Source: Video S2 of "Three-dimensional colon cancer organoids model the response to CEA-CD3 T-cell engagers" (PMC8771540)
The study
The authors culture three-dimensional colon tumour spheroids and patient-derived organoids with human T cells, add bispecific antibodies that bind the tumour antigen CEA and CD3 on T cells, and follow the cocultures by live confocal microscopy.

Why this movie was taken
It compares two patient-derived organoids with different surface CEA. Top row: organoid 47389 (labelled CEA Hi); bottom row: 53436 (labelled CEA Lo). Columns: irrelevant mouse IgG1 control (Ctrl), CEA-TCB (lower affinity for CEA), CEACAM5-TCB (higher affinity); antibodies at 1 µg/mL. Red: tumour cells prelabelled with a tracker dye. Blue: prelabelled, preactivated T cells. Green: a probe that fluoresces on nuclear DNA once cleaved by active caspase 3, marking apoptosis. Methods state Z-stacks every 3 min for up to 12 h, usually with a 40x objective. Each panel has its own clock and scale bar (15 to 30 µm, so magnification differs); clocks start at 0 and read about 10 h in the panels still visible at the end. Some panels go black before others.

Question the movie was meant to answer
Does caspase 3 activation in the organoids differ with the antibody used and with the organoid's CEA level, and if so when and where?

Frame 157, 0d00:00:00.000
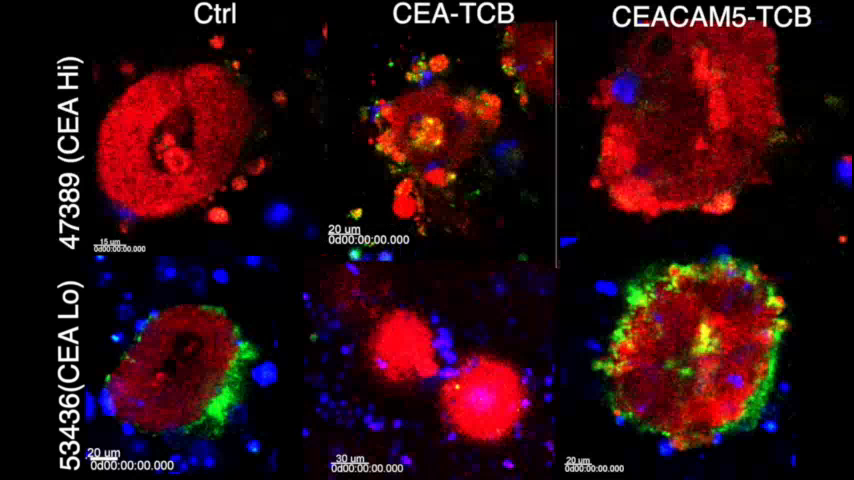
Each organoid is a ball of patient colon carcinoma cells, often an epithelium around a lumen, facing preactivated human T cells. A T-cell bispecific grips CEA on the tumour cell and CD3 on the T cell, so it can force a killing synapse regardless of what the T-cell receptor recognises. In other work, perforin and granzymes released there activate caspase 3 in the target; here the probe reports that activity on nuclear DNA. The experiment asks whether killing scales with CEA density and with the antibody's affinity for it.

The starting points are unequal. With control IgG, 47389 is an intact, thick-walled epithelium with shed cells in its lumen, few T cells nearby and almost no caspase signal. Its CEACAM5-TCB counterpart is also nearly caspase-negative, with one T cell at its edge, whereas the CEA-TCB organoid is already ragged, with caspase-positive material at its core and among surrounding fragments. T cells are more plentiful around 53436. They cluster between two compact, almost caspase-negative organoids under CEA-TCB, but caspase signal already lines one flank of the control and most of the CEACAM5-TCB rim. Since the control has it too, some of this death is probably antibody-independent, from culture or handling, so later change within each panel matters more than brightness now.

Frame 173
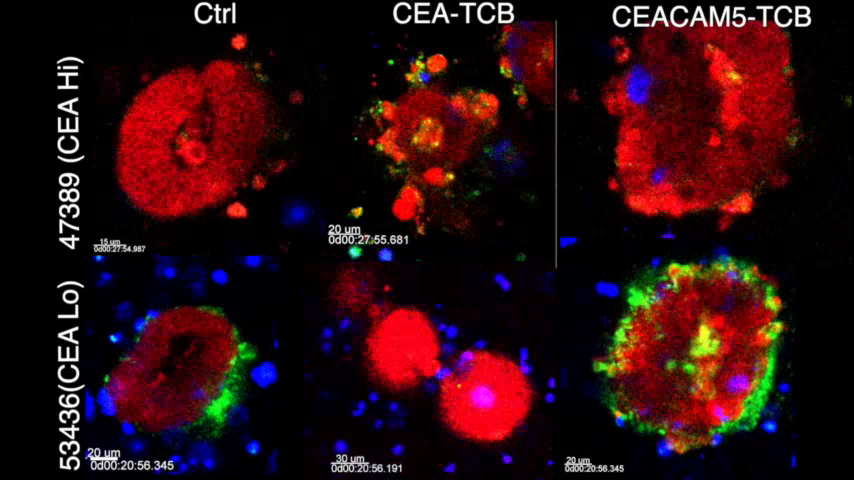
The cocultures are still in a search-and-contact phase in 47389, where T cells move within minutes and caspase 3 activity stays close to its starting pattern. Under control IgG, a T cell appears against the flank of 47389 at about 20 min and is gone by 28 min, as expected for contact without a CD3 bridge. Under CEACAM5-TCB, the T cell at the edge of 47389 stays there, and a second becomes distinct over the epithelium. Retention fits antibody bridging, but two cells cannot establish it, and the second may simply have come into focus. The luminal strip there gains only a trace of caspase signal.

The two caspase-positive 53436 organoids already diverge over 21 min. Under CEACAM5-TCB the caspase-positive area grows by about a quarter, at both rim and core, so cells are probably still entering apoptosis. Along the control it shrinks by about 14%, as expected if that death predates filming and the debris disperses or bleaches. Around CEA-TCB-treated 53436, the T-cell cluster between the organoids thins, and both organoids remain almost caspase-negative.

The control 47389 lumen narrows around its shed cells, which carry faint caspase signal, probably ordinary luminal turnover, although a focus shift could contribute.

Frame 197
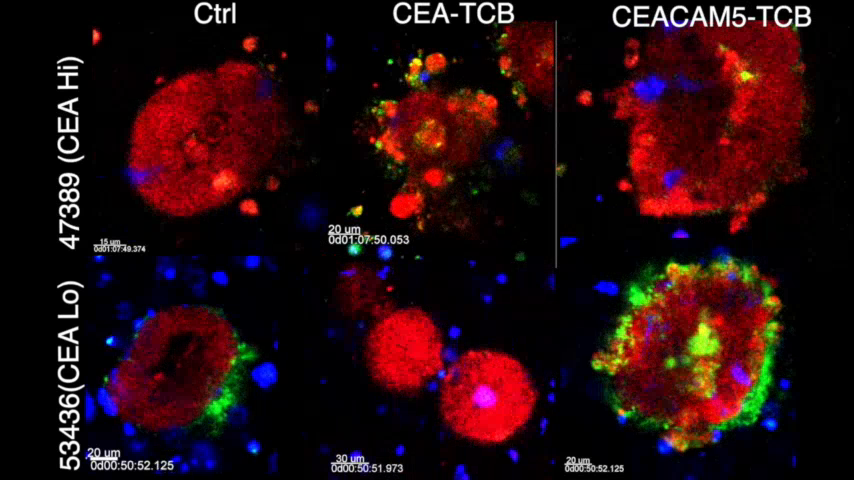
T cells are now being held on CEACAM5-TCB-treated 47389, but contact has not yet become visible killing. The edge T cell stays for another 40 min and changes from an elongated body lying along the margin to one spread inward over the epithelium. The second T cell also holds its place, so it was not a passing focus effect, and a fainter third moves in to lie beside the first by 68 min. This fits CD3 engagement arresting migration, although control-treated 47389 also receives T cells, one briefly near 40 min and another at the opposite flank by about 60 min. No new caspase 3 signal appears beside the held T cells; only the focus in the luminal strip sharpens. Granzyme delivery, caspase activation and probe accumulation may need longer, or these contacts are not lytic.

In control 47389, a dye-rich cell or small group appears within the wall, well away from the shrinking lumen, from about 50 min. It is caspase-poor and has probably come into the imaged plane.

One CEA-TCB-treated 53436 organoid holds a central body carrying T-cell dye. At about 19 µm it is more than twice as wide as the free T cells and does not move, so it is probably trapped luminal material. Control 53436 keeps losing caspase signal along its flank, while the CEACAM5-TCB rim holds steady.

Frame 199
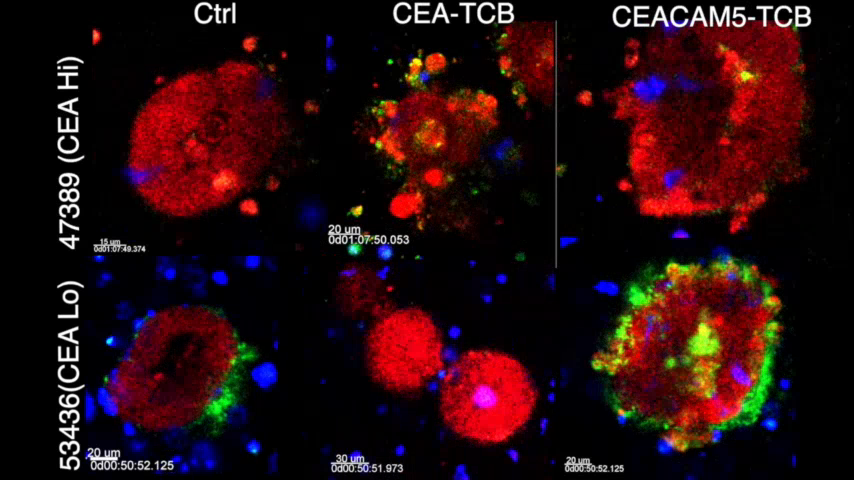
The system shows no biological change here: every panel clock reads the same as before, and the T cells, epithelium and caspase 3 signal are in the same places. This is a repeated time point, so it cannot count as further evidence that contacts are stable or that killing is delayed.

The held view does help show which cells are dying. Near the CEA-TCB-treated 47389 organoid, two rounded T cells carry caspase signal themselves, one strongly, so some apoptosis is in the effectors, perhaps activation-induced or from handling. Along the flank of control 53436, the caspase-positive material lies mostly outside the tracker-labelled epithelium, with little tracker dye of its own. It is probably shed, dye-depleted dead cells or debris, though dead T cells could contribute. Bispecific killing would be better supported by new signal inside tracker-labelled epithelium next to a held T cell.

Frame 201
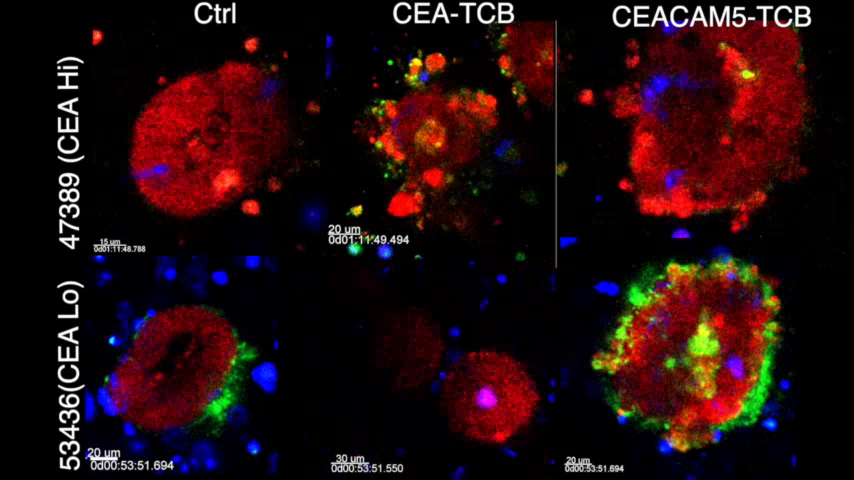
T cells are still probing the epithelium, and entering it does not require the bispecific. Within 4 min, the T cell at the flank of control-treated 47389 elongates and moves a few micrometres inward, over or between the tumour cells, with no caspase 3 signal beside it. Preactivated T cells are probably using ordinary adhesion and crawling here. This weakens inward spreading under CEACAM5-TCB as a sign of CD3 engagement; prolonged retention remains the better clue. There, the upper T cell changes from a compact body to a more extended one while holding its place, so it is retained but not rigidly arrested, and its neighbouring epithelium stays caspase-negative.

In CEA-TCB-treated 53436, tracker signal falls across all the organoids together, most in those farthest from the organoid holding the central body, and the dye of surrounding T cells falls with it. A focal shift is likelier than sudden lysis, since no caspase signal appears. The central body stays bright and in place. The other 53436 rims are unchanged.

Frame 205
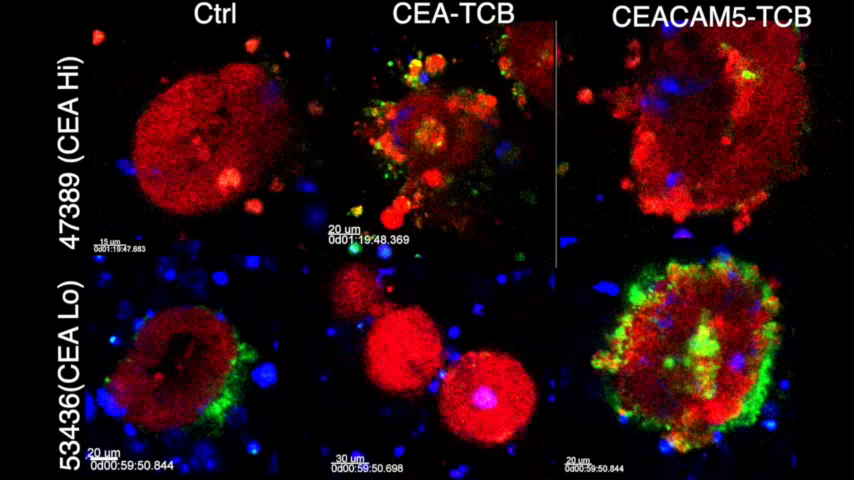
T cells are still making reversible contacts, and no new caspase 3 signal appears in tumour epithelium. In control-treated 47389, the T cell that had pushed inward withdraws over 8 min and rounds up at the outer flank, so entry without a CD3 bridge was brief. Under CEACAM5-TCB, the upper T cells shift and change shape but remain over the epithelium, and the lower one stays put. This contrast favours antibody-assisted retention, though only a few cells are involved.

In CEA-TCB-treated 53436, tracker signal returns in all the organoids, one brightening before the other. Lysed cells could not regain dye, so the earlier fall was focal drift. The apparent thinning of T cells between these organoids may have been partly focal too, since several are visible there again. The central body, which carries both tracker and T-cell dye, is unmoved through the whole excursion, as expected of material trapped in a lumen rather than a crawling T cell.

Beside CEA-TCB-treated 47389, rounded tumour cells shift outward without gaining caspase signal, probably loosely attached cells rearranging.

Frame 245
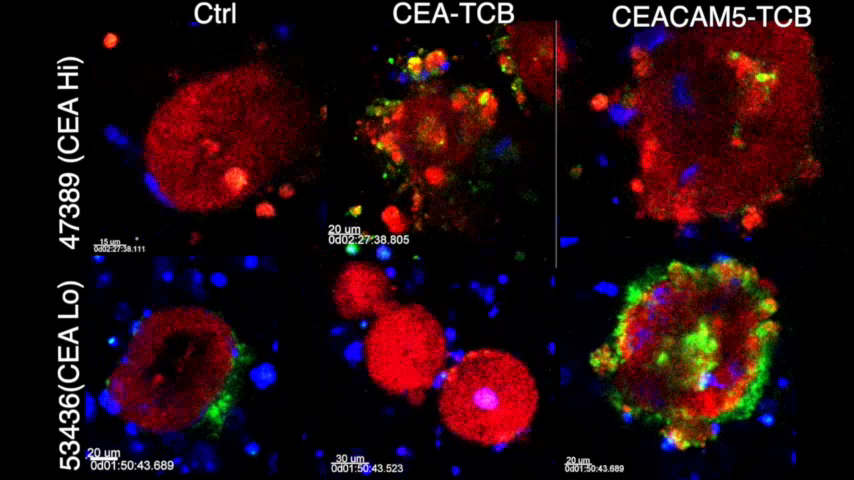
A T-cell contact is followed within minutes by caspase 3 activation in CEA-TCB-treated 47389. At about 1 h 32 min a T cell reaches the dye-rich lobe at the organoid's edge; 4 to 8 min later a bright focus appears in a tracker-labelled cell about 8 µm from it, grows to roughly nuclear size and persists while the T cell lingers and then leaves. This order fits bispecific killing. In other work, T cells can take under 25 min to kill leukocyte targets but often hours for other targets [PMC8410835], so the triggering contact could also have been an earlier one out of view.

Elsewhere contact stays unproductive over about 68 min. In control 47389, T cells visit several sites and leave, ending with one flattened along the flank and no caspase signal beside it. Under CEACAM5-TCB, the upper group disperses: one T cell remains elongated over the epithelium, while others lie at the margin, and caspase signal rises mainly in the luminal strip.

In CEACAM5-TCB-treated 53436, several T cells overlap the organoid, one touching its caspase-positive core, which looks broader late in the interval; a focal shift could explain it. Control 53436 again loses caspase signal along its flank. In CEA-TCB-treated 53436, the central body stays rounded and immobile.

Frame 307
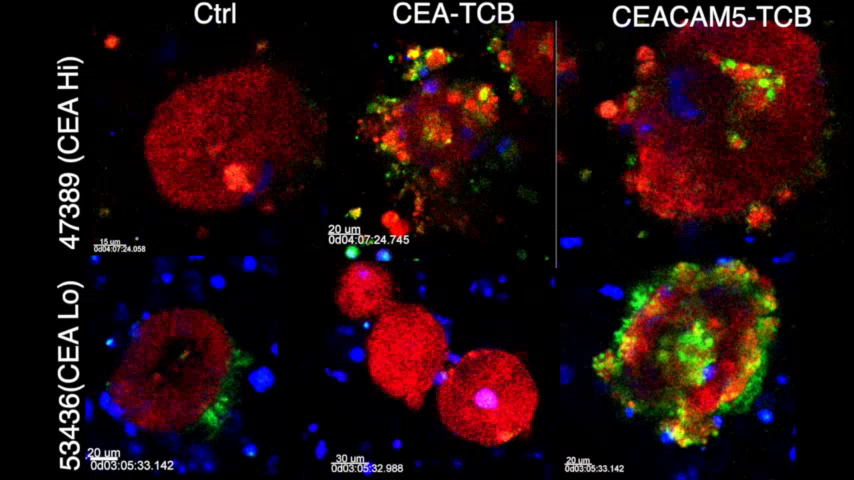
Caspase 3 activity is now increasing in CEACAM5-TCB-treated 47389, mainly among luminal cells and locally at the margin; its area rises about 2.4-fold over 100 min. The luminal strip goes from one main focus to several nucleus-sized spots, with another nearby. A caspase-positive patch where a T cell had pressed against the margin persists after it leaves, as expected if killing outlasts contact. A brighter, dye-poor sphere flares lower on the margin and fades, so it could be an apoptotic body or a dying T cell. The upper T cell remains over largely caspase-negative epithelium, and the lower one has gone. Antibody-driven killing is plausible but limited; luminal turnover could explain the strip.

In CEA-TCB-treated 47389, the caspase-positive focus on the edge lobe persists, and the organoid's total signal rises by about 30%. In control 47389, a T cell reaches the dye-rich cells in the wall without triggering caspase signal.

In CEACAM5-TCB-treated 53436, the core signal stays broad for 75 min and becomes granular, which makes a brief focal shift less likely. CEA-TCB-treated 53436 remains almost caspase-negative despite a new T cell overlapping the smallest organoid.

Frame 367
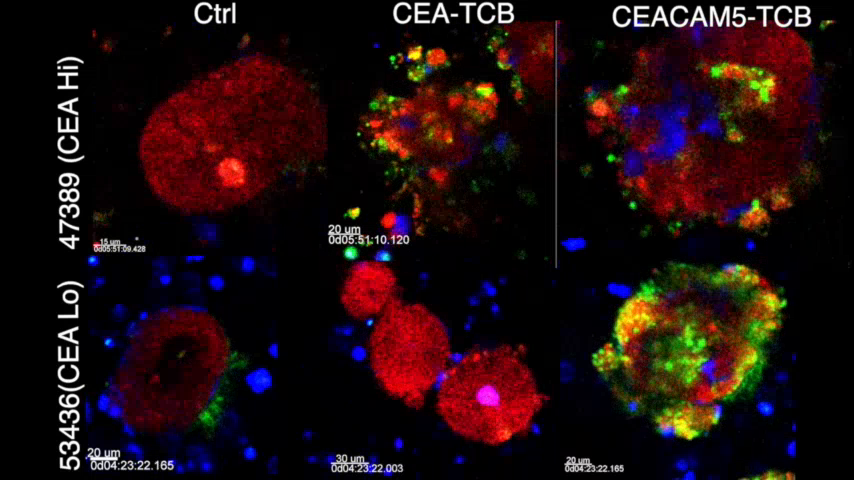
T cells are now accumulating on CEACAM5-TCB-treated 47389 rather than only passing over it. Over roughly 100 min, one or two cells over the epithelium become a loose cluster of several that keeps changing shape. CD3 engagement, local chemokines or both could recruit and hold them. Small caspase 3-positive bodies gather along the nearby margin, and a T cell wedges beside a dye-rich bud at the opposite margin about half an hour before caspase signal strengthens on that bud. That order fits local killing, but most epithelium under the cluster remains caspase-negative. In control 47389, T cells repeatedly touch the flank and leave without caspase signal.

In CEACAM5-TCB-treated 53436, one flank changes from mainly dye-poor caspase signal outside the rim to signal overlapping tracker dye. This probably means tumour cells are dying there, despite low CEA, although a focal shift could contribute. In CEA-TCB-treated 53436, the smooth margin of the organoid with the central body turns knobbly in the last 40 min or so, with almost no caspase signal, so cells are probably bulging or loosening before any death is visible. CEA-TCB-treated 47389 gains a T cell beside dye-rich cells, without a clear new caspase response.

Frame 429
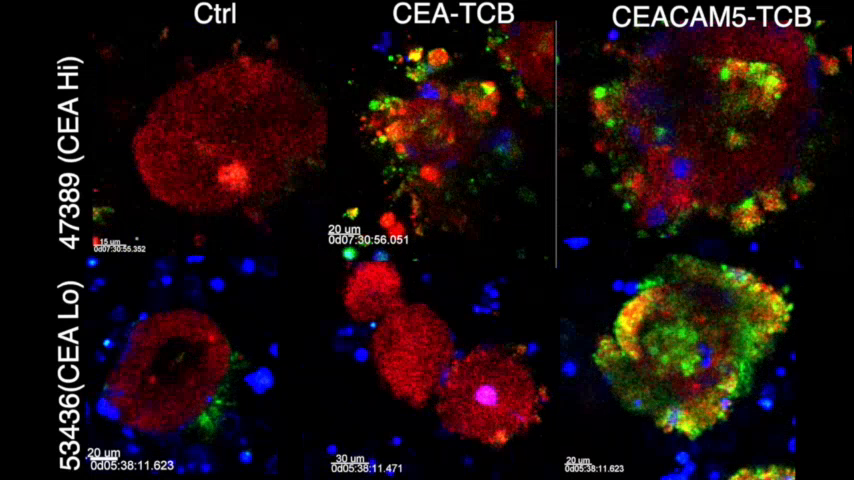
T cells on CEACAM5-TCB-treated 47389 are separating again. Over 100 min the cluster breaks into single cells, some crawling across the epithelium and along its margin, so the accumulation was temporary. Near the end, caspase 3 signal appears on T-cell dye where the cluster had been. This could be an apoptotic effector or a dying tumour cell with a T cell above or below it. The marginal caspase-positive buds persist, but most epithelium remains negative. Luminal caspase signal becomes more diffuse and overlaps more tracker dye, perhaps as dead cells fragment and mix, or as focus shifts. Control 47389 again receives T cells at several sites without caspase signal.

CEACAM5-TCB-treated 53436 is reorganising. A dark gap widens between its core and one caspase-positive flank, which narrows to a crescent, while tracker dye fades at the opposite, lower flank. Dying cells are probably shrinking, detaching and leaking dye, although focus could contribute. A T cell remains in the core. In CEA-TCB-treated 53436, the margin of the organoid with the central body grows more ragged, while caspase signal is limited to a speck or two there, so its surface is loosening ahead of any clear apoptosis.

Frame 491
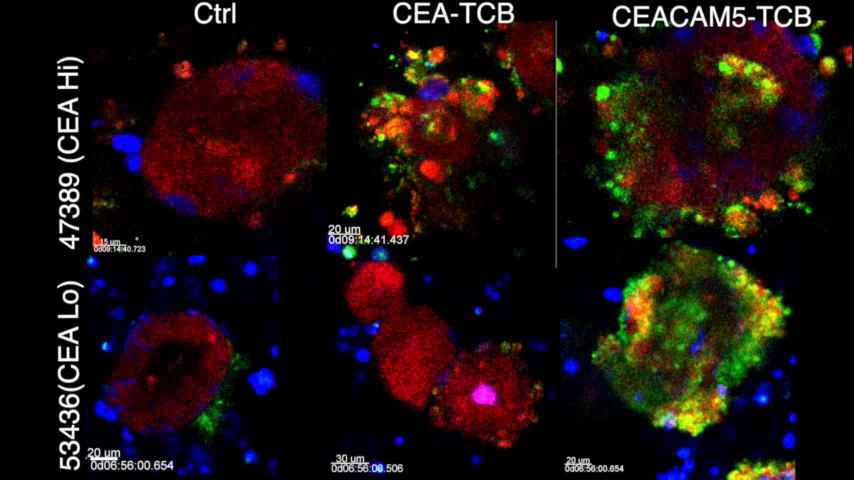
Caspase 3 activity is now spreading along one flank of CEACAM5-TCB-treated 47389 and the adjoining lower margin, the clearest gain so far in this CEA-high organoid. About an hour into the interval, scattered marginal bodies are joined by diffuse and granular signal that reaches into the epithelium; the caspase-positive share of the flank region goes from about 9% to 23%. This is the side T cells had been crawling over, and most are fainter or gone from it by the end. Death following earlier contacts fits delayed bispecific killing, though a focal shift may exaggerate its breadth. Control-treated 47389 is a useful contrast: T cells press against several flanks, yet no comparable signal appears.

CEA-TCB-treated 47389 also gains caspase signal, by about a third, and a compact focus sharpens in its core.

In CEACAM5-TCB-treated 53436, the caspase-positive crescent breaks up as T-cell dye appears between it and the outer rim, while the core signal becomes fainter and more diffuse. A T cell has probably entered a gap in dying tissue, so its arrival cannot explain the earlier death there. In CEA-TCB-treated 53436, the already ragged organoid gains several faint caspase-positive specks along its edge, perhaps the start of shedding.

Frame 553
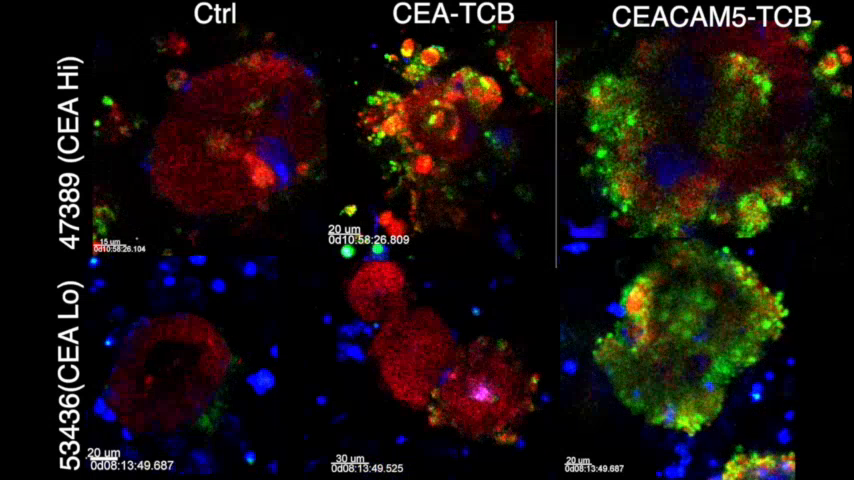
Apoptosis in CEACAM5-TCB-treated 47389 is still expanding along the flank where it spread, while T cells return to the boundary of the dying zone. Over 104 min, the caspase 3-positive share of that flank region doubles, from about 23% to 50%, and the tracker-labelled epithelium there breaks into granular patches, as expected for dying cells fragmenting. T-cell dye beside it ebbs, then builds into a broad patch from about 68 min, probably several cells or one spread cell. Most of the opposite epithelium remains caspase-negative despite T cells visiting its margin. This steady rise makes a focal artefact less likely, though antibody dependence rests on one organoid.

In control 47389, T cells end beside dye-rich cells without clear caspase signal on them. CEA-TCB-treated 47389 gains roughly another fifth in caspase-positive area. Its core focus, already present at the start, stays bright inside a sharper ring, so focus may contribute. A rounded T cell nearby concentrates its faint caspase signal into a bright, nucleus-sized spot by about 10 h 40 min, so an effector is dying.

CEACAM5-TCB-treated 53436 loses tracker dye at its rim while caspase signal becomes more even, probably late dye leakage and collapse. CEA-TCB-treated 53436 keeps its caspase specks on the ragged edge, where they increase about threefold.

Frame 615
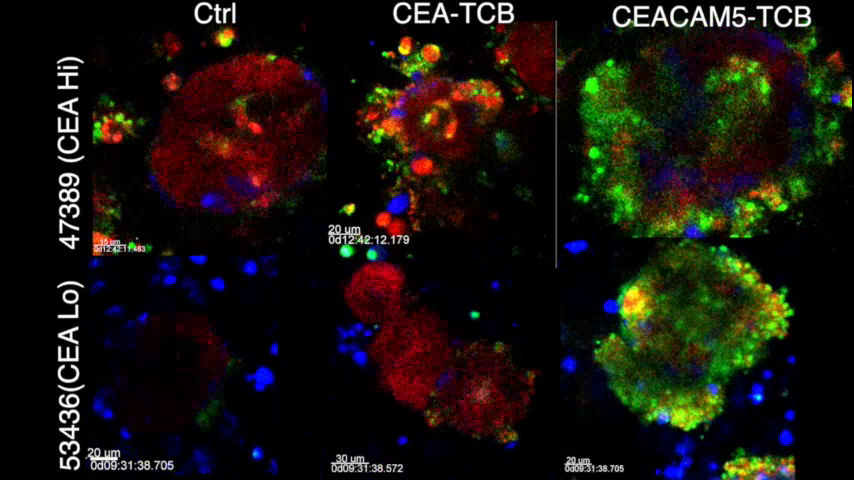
T cells in CEACAM5-TCB-treated 47389 are dispersing from the dying flank, while apoptosis keeps spreading without continued crowding. The broad T-cell patch lasts about 50 min, then breaks into smaller bodies, supporting a cluster rather than one spread cell. Meanwhile the caspase 3-positive share of the flank region rises from about 50% to 62%, and the outer margin of the opposite epithelium roughly doubles its signal as T cells line it, though most cells there remain negative. A bright, dye-poor caspase-positive body stays in view for about 40 min, probably an apoptotic fragment or T cell. The round marginal bud breaks up late, as expected of advanced apoptosis.

Control 47389 keeps its epithelium as T cells come and go beside the dye-rich cells, but it is not free of death. Caspase signal strengthens around a small cavity, at one spot on the margin and in clusters just outside, still covering only about 1 to 2% of the organoid. Some late apoptosis is therefore antibody-independent.

Control 53436 loses tracker signal in the last 15 min without a caspase rise, so a focal shift is likelier than lysis. In CEA-TCB-treated 53436 the tracker dims only gradually, and the central body loses its T-cell dye. CEACAM5-TCB-treated 53436 shows stronger tracker dye again at its caspase-positive rim, so the earlier loss was probably partly focal.

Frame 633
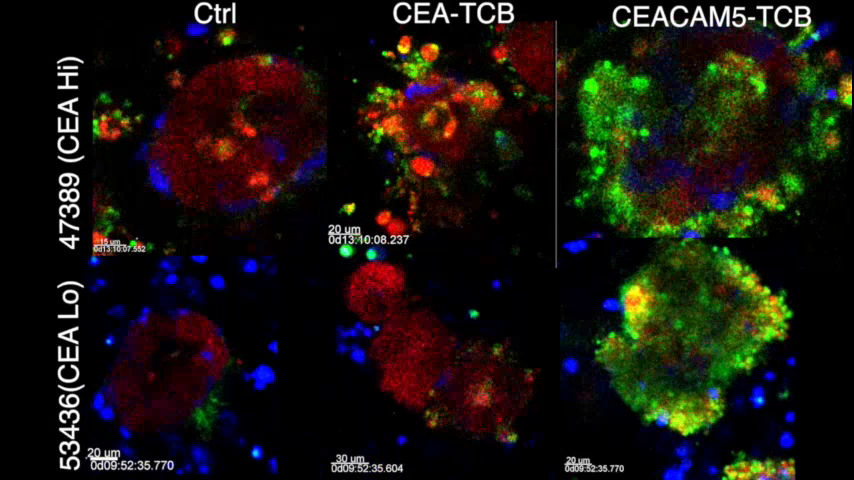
T cells are still moving within minutes, and apoptosis is still advancing slowly in CEACAM5-TCB-treated 47389. The T cells that lined its opposite epithelium break up into scattered cells, and one rounds up over the lower epithelium. In 28 min the caspase 3-positive share of the dying flank region rises from about 62% to 71% and that of the opposite outer margin from about 20% to 26%. Discrete rounded bodies, probably apoptotic fragments, appear along the flank's inner edge, so the dying zone is encroaching on its neighbours while much of the lower and opposite epithelium remains negative.

Control 47389 shows again that contact alone is not enough. T cells cross beside the dye-rich cells over about 20 min, then most lie along the flanks, with no clear caspase signal on those cells. A separate internal focus becomes more compact and caspase-positive away from the T cells, fitting ordinary turnover or a slight focus change.

Control 53436 regains tracker dye and a visible lumen within 6 min, confirming that its earlier loss was focal rather than lysis; caspase signal stays outside its flank. The other 53436 organoids barely change. In CEA-TCB-treated 47389, a T cell leaves the dye-rich cells without a new caspase response.

